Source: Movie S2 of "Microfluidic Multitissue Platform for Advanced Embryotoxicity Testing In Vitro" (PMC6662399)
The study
The authors build a microfluidic chip in which embryoid bodies (EBs), 3D tissues formed from mouse embryonic stem cells (line ES-D3), can be cultured together with human liver microtissues to test drugs for embryotoxicity. EBs form in hanging drops; on day 5 the chip is flipped to a standing-drop configuration, so that the EB settles on the bottom of its gelatin-coated compartment.

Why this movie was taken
It belongs to a comparison of EBs cultured with and without liquid flow, in the absence of liver microtissues. This one is most likely the static, no-flow condition; the companion movie under flow is similar, and the frames carry no label to tell them apart. Single bright-field view of one EB, no fluorescent markers. The caption gives a 30 min acquisition interval over 5 days, but the file has about 30 frames and its printed clock runs from 0 h to 116 h, so frames are about 4 h apart. Scale bar 200 µm.

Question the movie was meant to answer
How do the shape of the EB and its relation to the surface change over time, if at all, and when?

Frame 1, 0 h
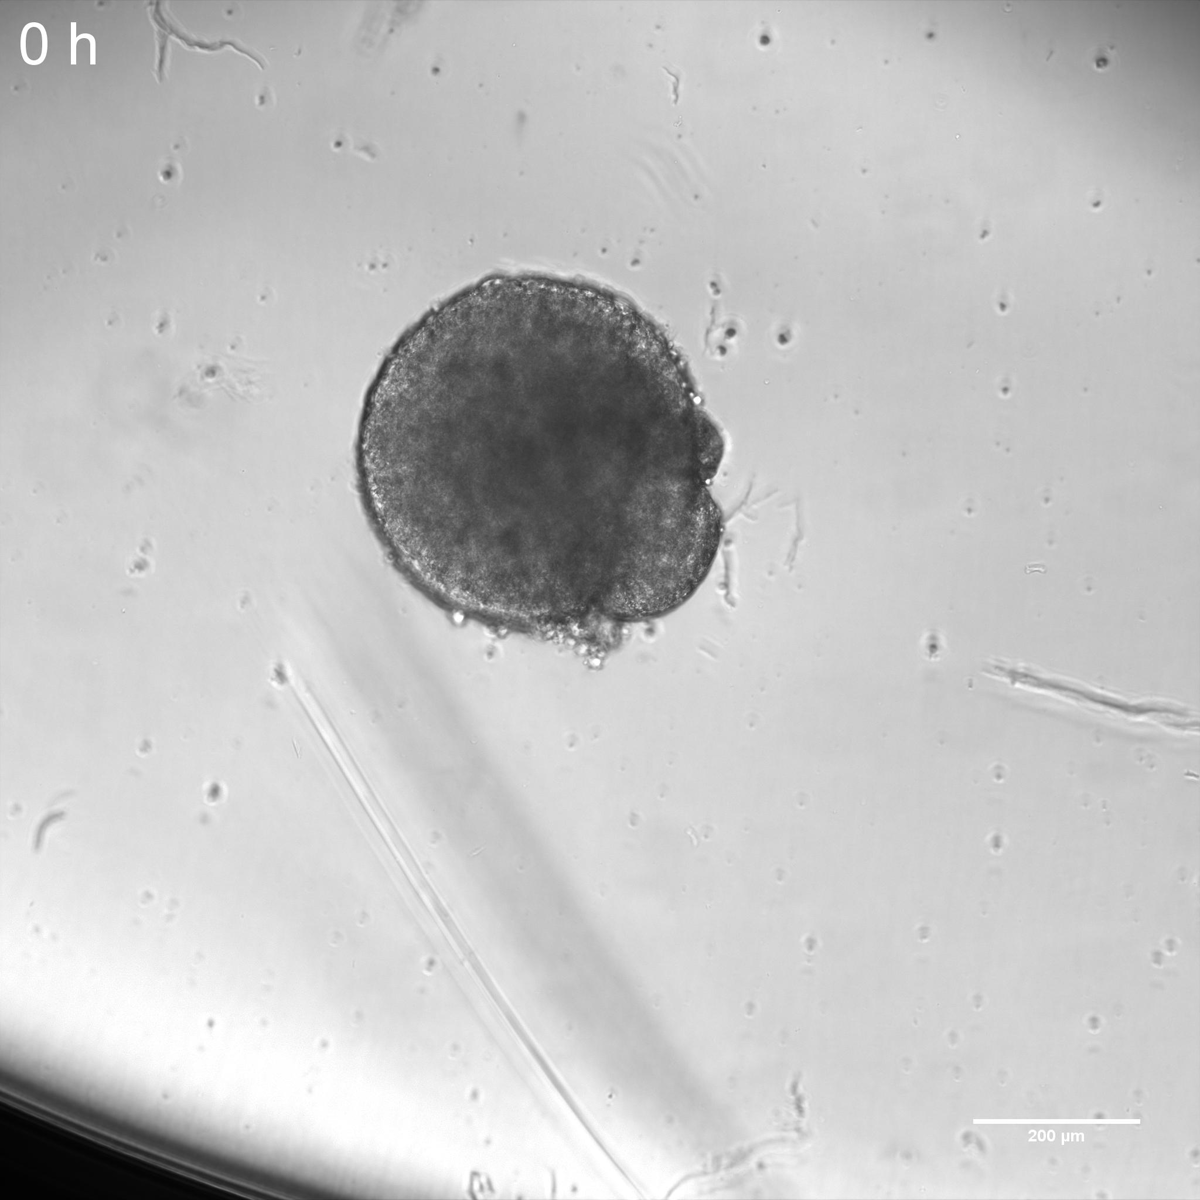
The embryoid body is a ball of thousands of cells grown from mouse ES cells, held together largely by E-cadherin junctions. By day 5 of hanging-drop culture, EBs from other work have typically left pluripotency: an outer layer resembling primitive endoderm often encloses cells moving into early germ-layer fates, including the mesoderm that later yields beating cardiomyocytes. Flipping the chip rests the EB on gelatin, denatured collagen that cells can grip through integrins, directly or via fibronectin adsorbed from serum. The experiment asks whether cohesion keeps the tissue a sphere or whether cell–substrate adhesion wins, letting cells crawl out and the body flatten, here most likely without flow.

At 0 h cohesion dominates. The EB is compact, about 430 µm across, and its smooth, sharp margin has no skirt of spreading cells, so there is no sign of attachment beyond simple contact. Its centre is dark because thick, dense tissue blocks light; this alone cannot show a necrotic core, although diffusion limits make poor oxygenation plausible at this size. Clefts set off a large and a small lobe on one side, probably from uneven growth or incomplete fusion of aggregates. Small rounded, refractile bodies cling near the larger cleft, probably shed or dying cells.

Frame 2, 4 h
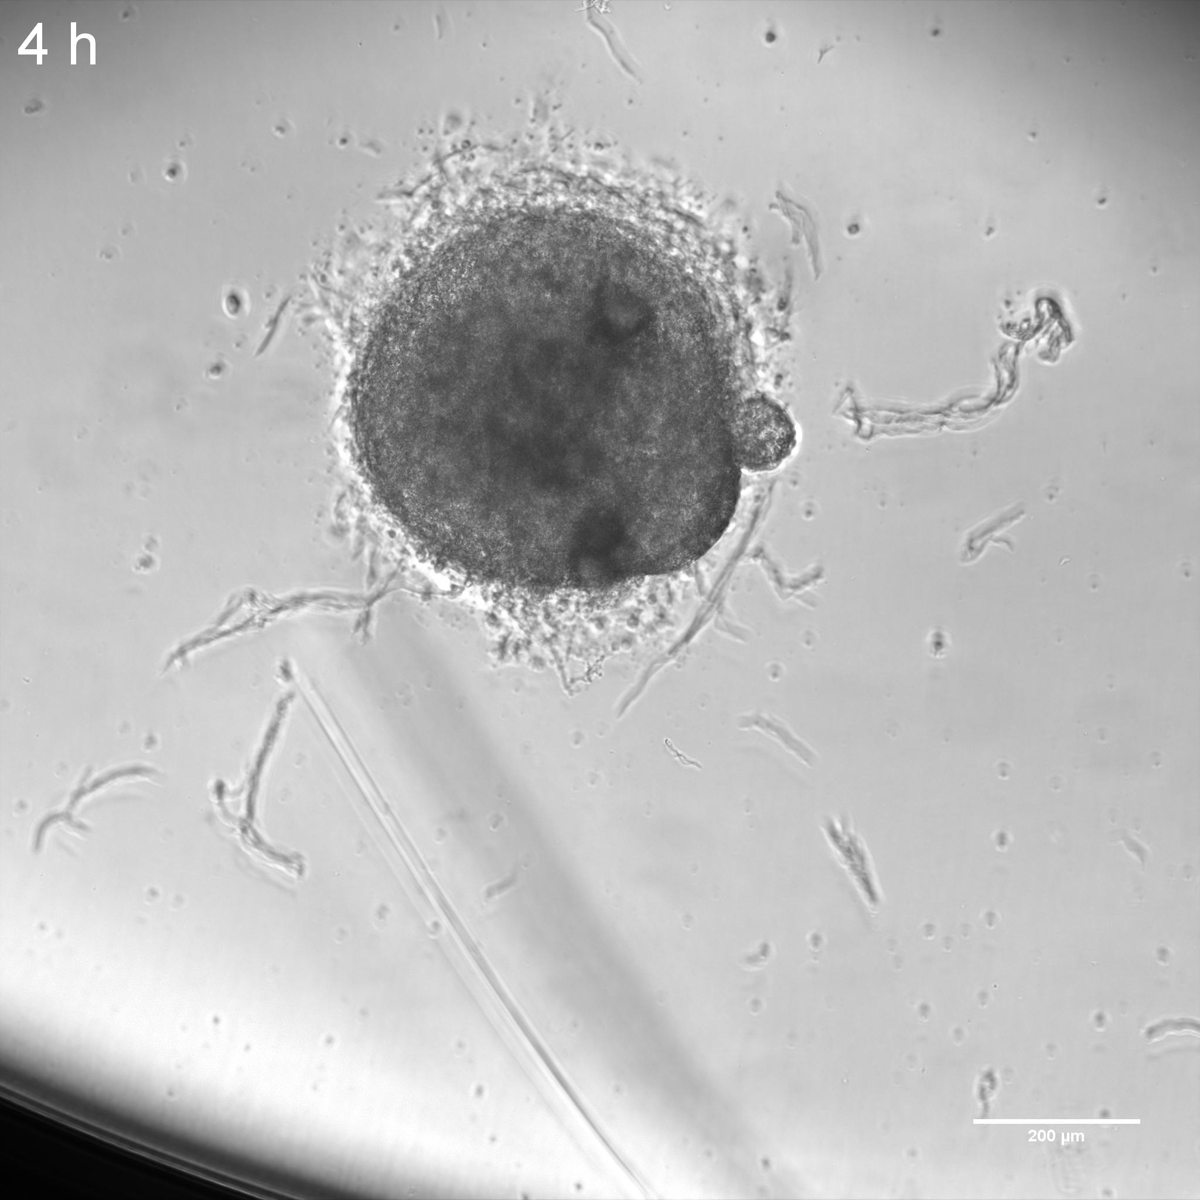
Within four hours the embryoid body has gained a loose collar of cells or cell-sized bodies, the first sign that its outer surface is no longer sealed. The collar is uneven, reaching roughly 70–100 µm at its widest and nearly absent beside the former large lobe. Outer cells may be gripping the gelatin and starting to crawl out, but many of these bodies look rounded and refractile rather than flat, so shed or dying cells collecting around the tissue could explain much of it. A coherent, expanding sheet would favour outgrowth.

Firm anchorage is not shown: the body moved about 60 µm relative to the fixed scratch in the floor. Cohesion still keeps the core round and thick, now about 460 µm across, a modest widening that could reflect growth, slight settling or reorientation. The large lobe's cleft is mostly hidden, through fusion or turning, while the small lobe stands out as a rounded bud.

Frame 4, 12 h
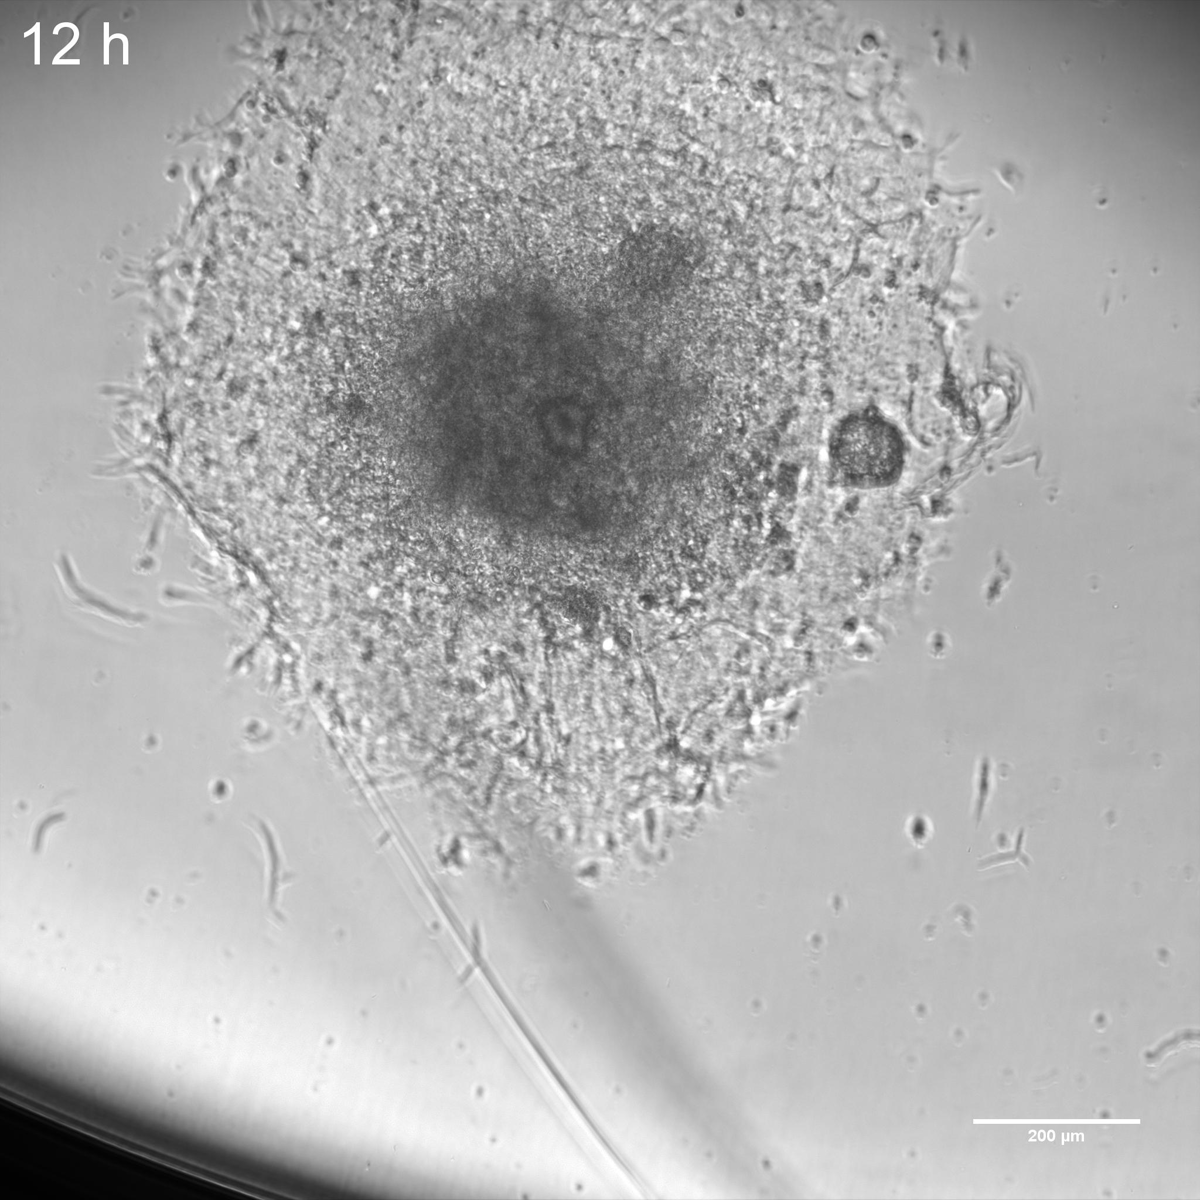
Cell–substrate adhesion has overtaken cohesion: the embryoid body is spreading over the gelatin like a droplet wetting a surface, as other cell aggregates do on adhesive substrates by sending out a thin precursor film of motile cells (PMC5691206). The advancing margin is already a continuous sheet with small protrusions by 8 h, supporting true outgrowth at 4 h, though some collar bodies may still have been shed cells. The sheet widens from roughly 600 to about 1,000 µm, its edge advancing about 25 µm/h, plausibly through integrin grip and actin-driven crawling, and by 12 h it reaches the limit of the view on one side.

As the sheet expands, the sharp-edged sphere loses its boundary, leaving a smaller, diffuse dark centre about 350 µm across. Cells are thus moving outward and the tissue is thinning; proliferation may contribute, but eight hours is too short for it to explain most of this spread. The core has held its position against the floor scratch to within about 10 µm per interval since 4 h, consistent with firm anchorage.

The small bud stays round and compact while moving over 100 µm outward, probably carried by the spreading tissue. Dark, rounded bodies scattered across the sheet could be dying or dividing cells.

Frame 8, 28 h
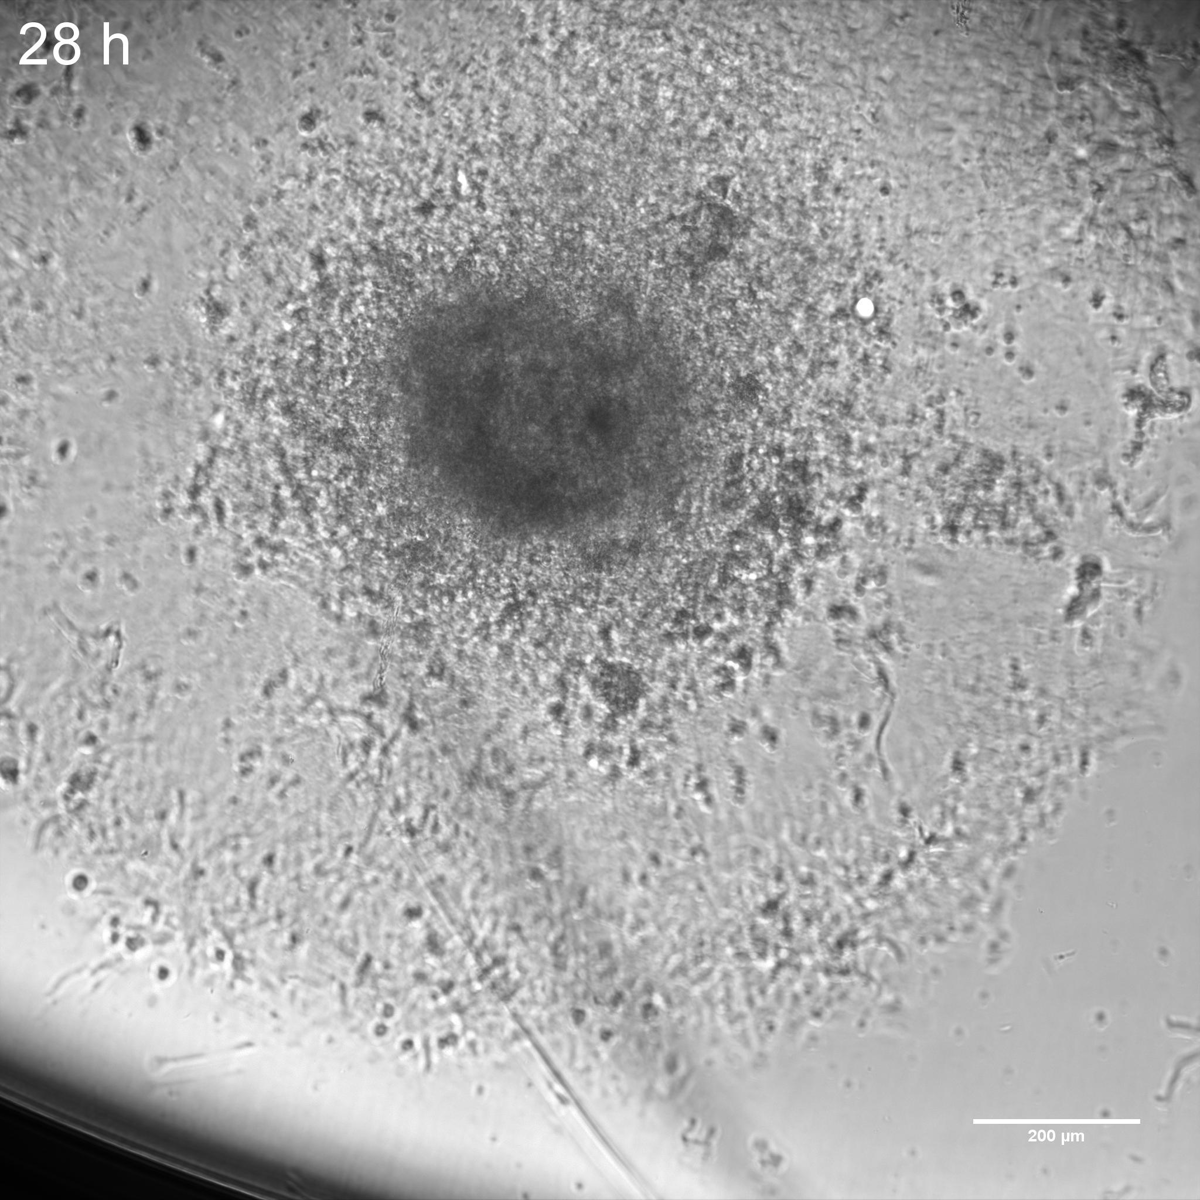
The embryoid body keeps spreading, but its visible front now advances about 11–15 µm/h, roughly half the earlier pace. Its sheet has run out of view on one side since 12–16 h and does so on further sides by 24–28 h. As the perimeter lengthens, the same supply of cells must cover more area, which may explain part of the slowing; rising tension in the sheet could add to it.

The tissue has sorted into three zones: a dense core, a piled-up granular ring about 800 µm across, and a thin, translucent outer sheet dotted with rounded bodies, probably dying, dividing or shed cells. The core, still about 350 µm wide, has become rounder rather than smaller, so its thinning has largely stalled; cohesion or replacement by proliferation could maintain it.

The small bud repeats the parent's transition. It rides about 150 µm outward, stays compact through 16 h, loosens from 20 h, then flattens into a granular patch by 28 h, probably as its cells join or spread over the sheet; disintegration is possible.

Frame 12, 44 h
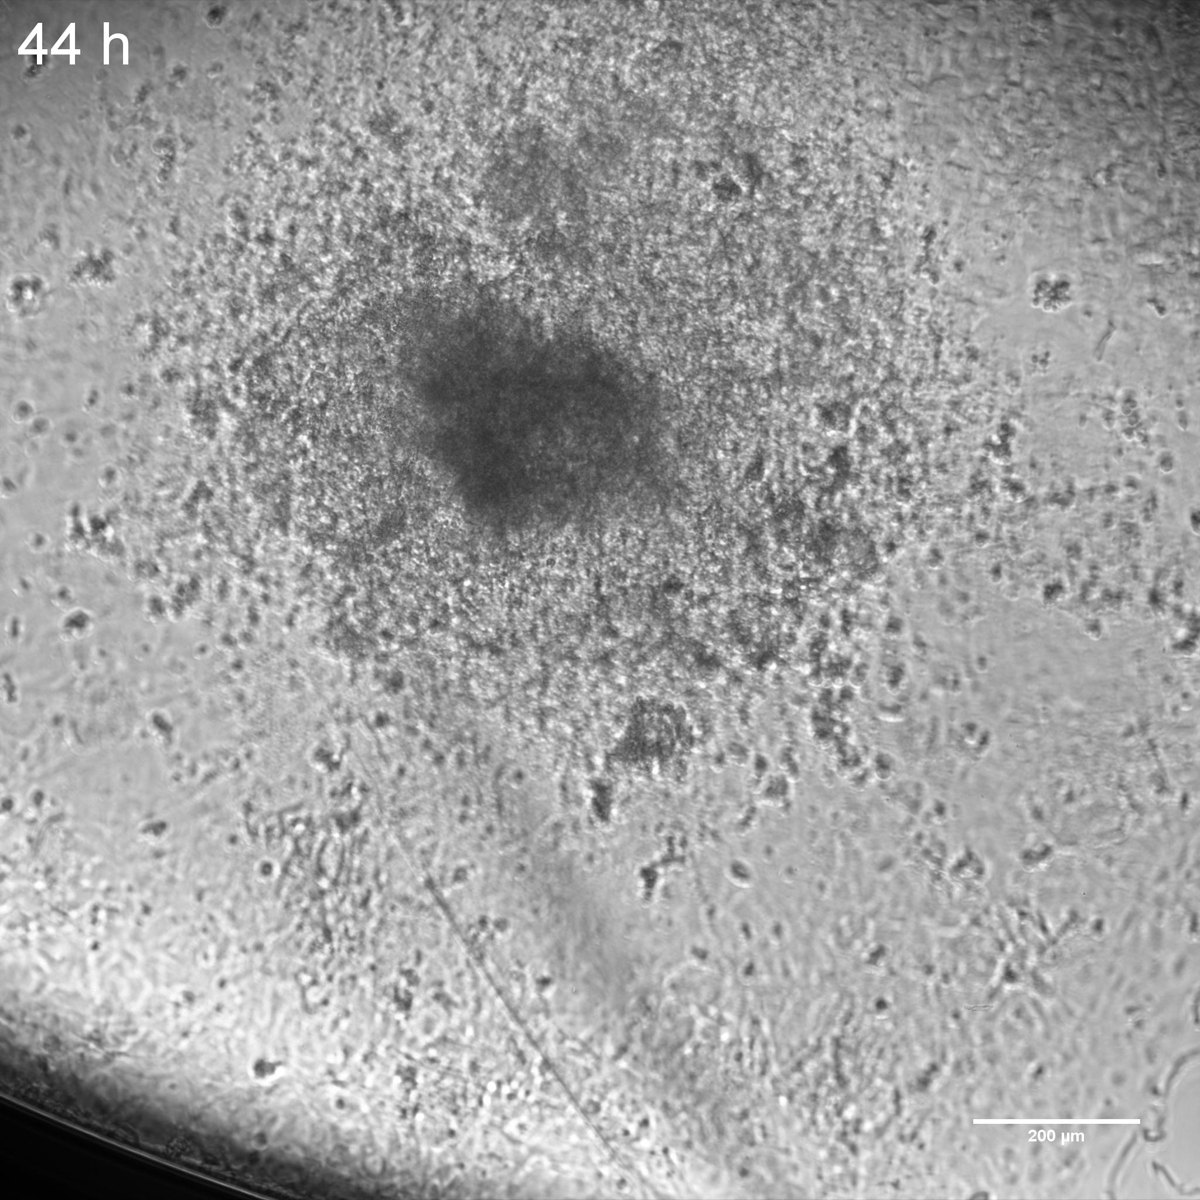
The outgrowth is using up the free gelatin in view. The thin outer sheet reaches the compartment wall along one side by about 36 h and fills most of the remaining visible floor by 40 h. It already runs out of view on other sides, so cells can still spread there as well as crowd and thicken here.

Behind it, cells still move outward: the granular ring widens from roughly 830 to 1,000 µm, about 5 µm/h per side, and carries a compact cluster at its rim some 70 µm outward. The core shrinks modestly, from about 350 to 300 µm, and turns angular, so the stall noted at 28 h was temporary. Uneven export of cells into the ring probably reshapes it; death inside the core cannot be excluded.

A new dense patch, about 150 µm across, appears beside the core from 36 h, probably local piling-up or proliferation. The flattened bud breaks into scattered clumps by 36 h, suggesting partial disintegration, though some cells may have joined the sheet.

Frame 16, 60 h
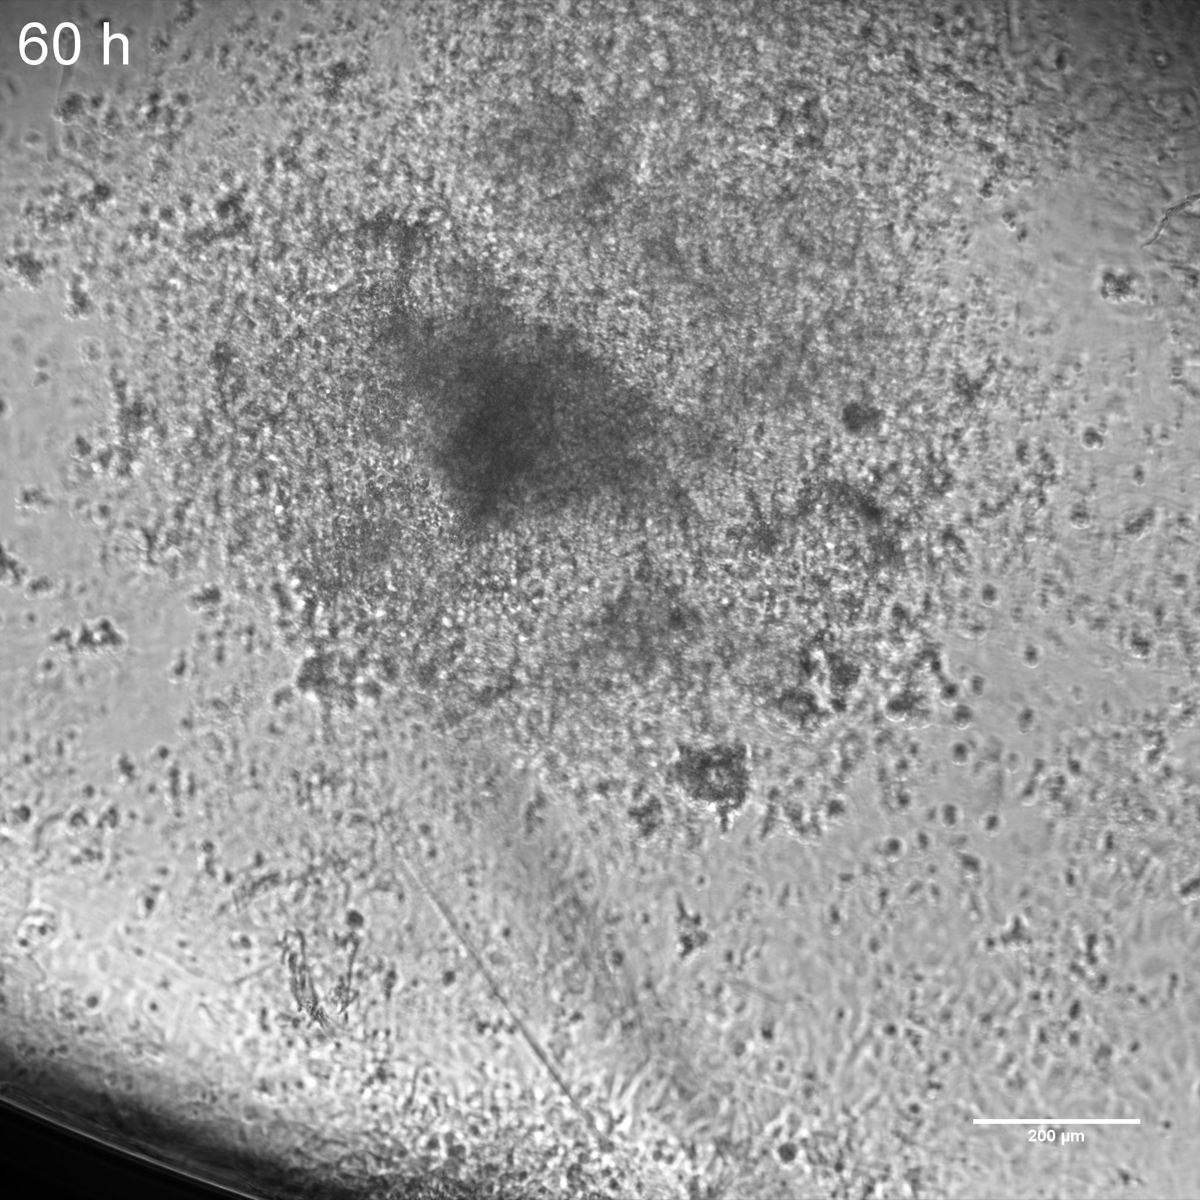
The outgrowth is still flowing outward on all sides, although most of the visible floor is covered. Clumps riding the sheet travel roughly 30–90 µm away from the core, the compact rim cluster near the top of that range. The flow is fastest by 48 h, about 8 µm/h, and then falls to around 3 µm/h. Cells probably still have room beyond the view, or they pack tighter at the edge.

At the compartment wall the sheet's hold fails and recovers. It pulls back at 48 h, covers the wall again by 52 h, pulls back farther at 56 h to bare a smooth-edged strip roughly 100 µm wide, and covers it again by 60 h. Tension in a weakly anchored margin, followed by re-spreading, would fit, although frames 4 h apart cannot show how it returns.

The core keeps thinning unevenly. It becomes triangular and its half beside the rim cluster turns paler, probably as cells leave there faster. The patch noted at 36 h loosens into the granular ring, while a new one, about 120 µm across, forms between core and rim cluster from 48 h and persists; local proliferation or cell sorting could explain it.

Dark bodies at the ring's edge gather into discrete clumps, probably cohesive cells or shed, dying ones.

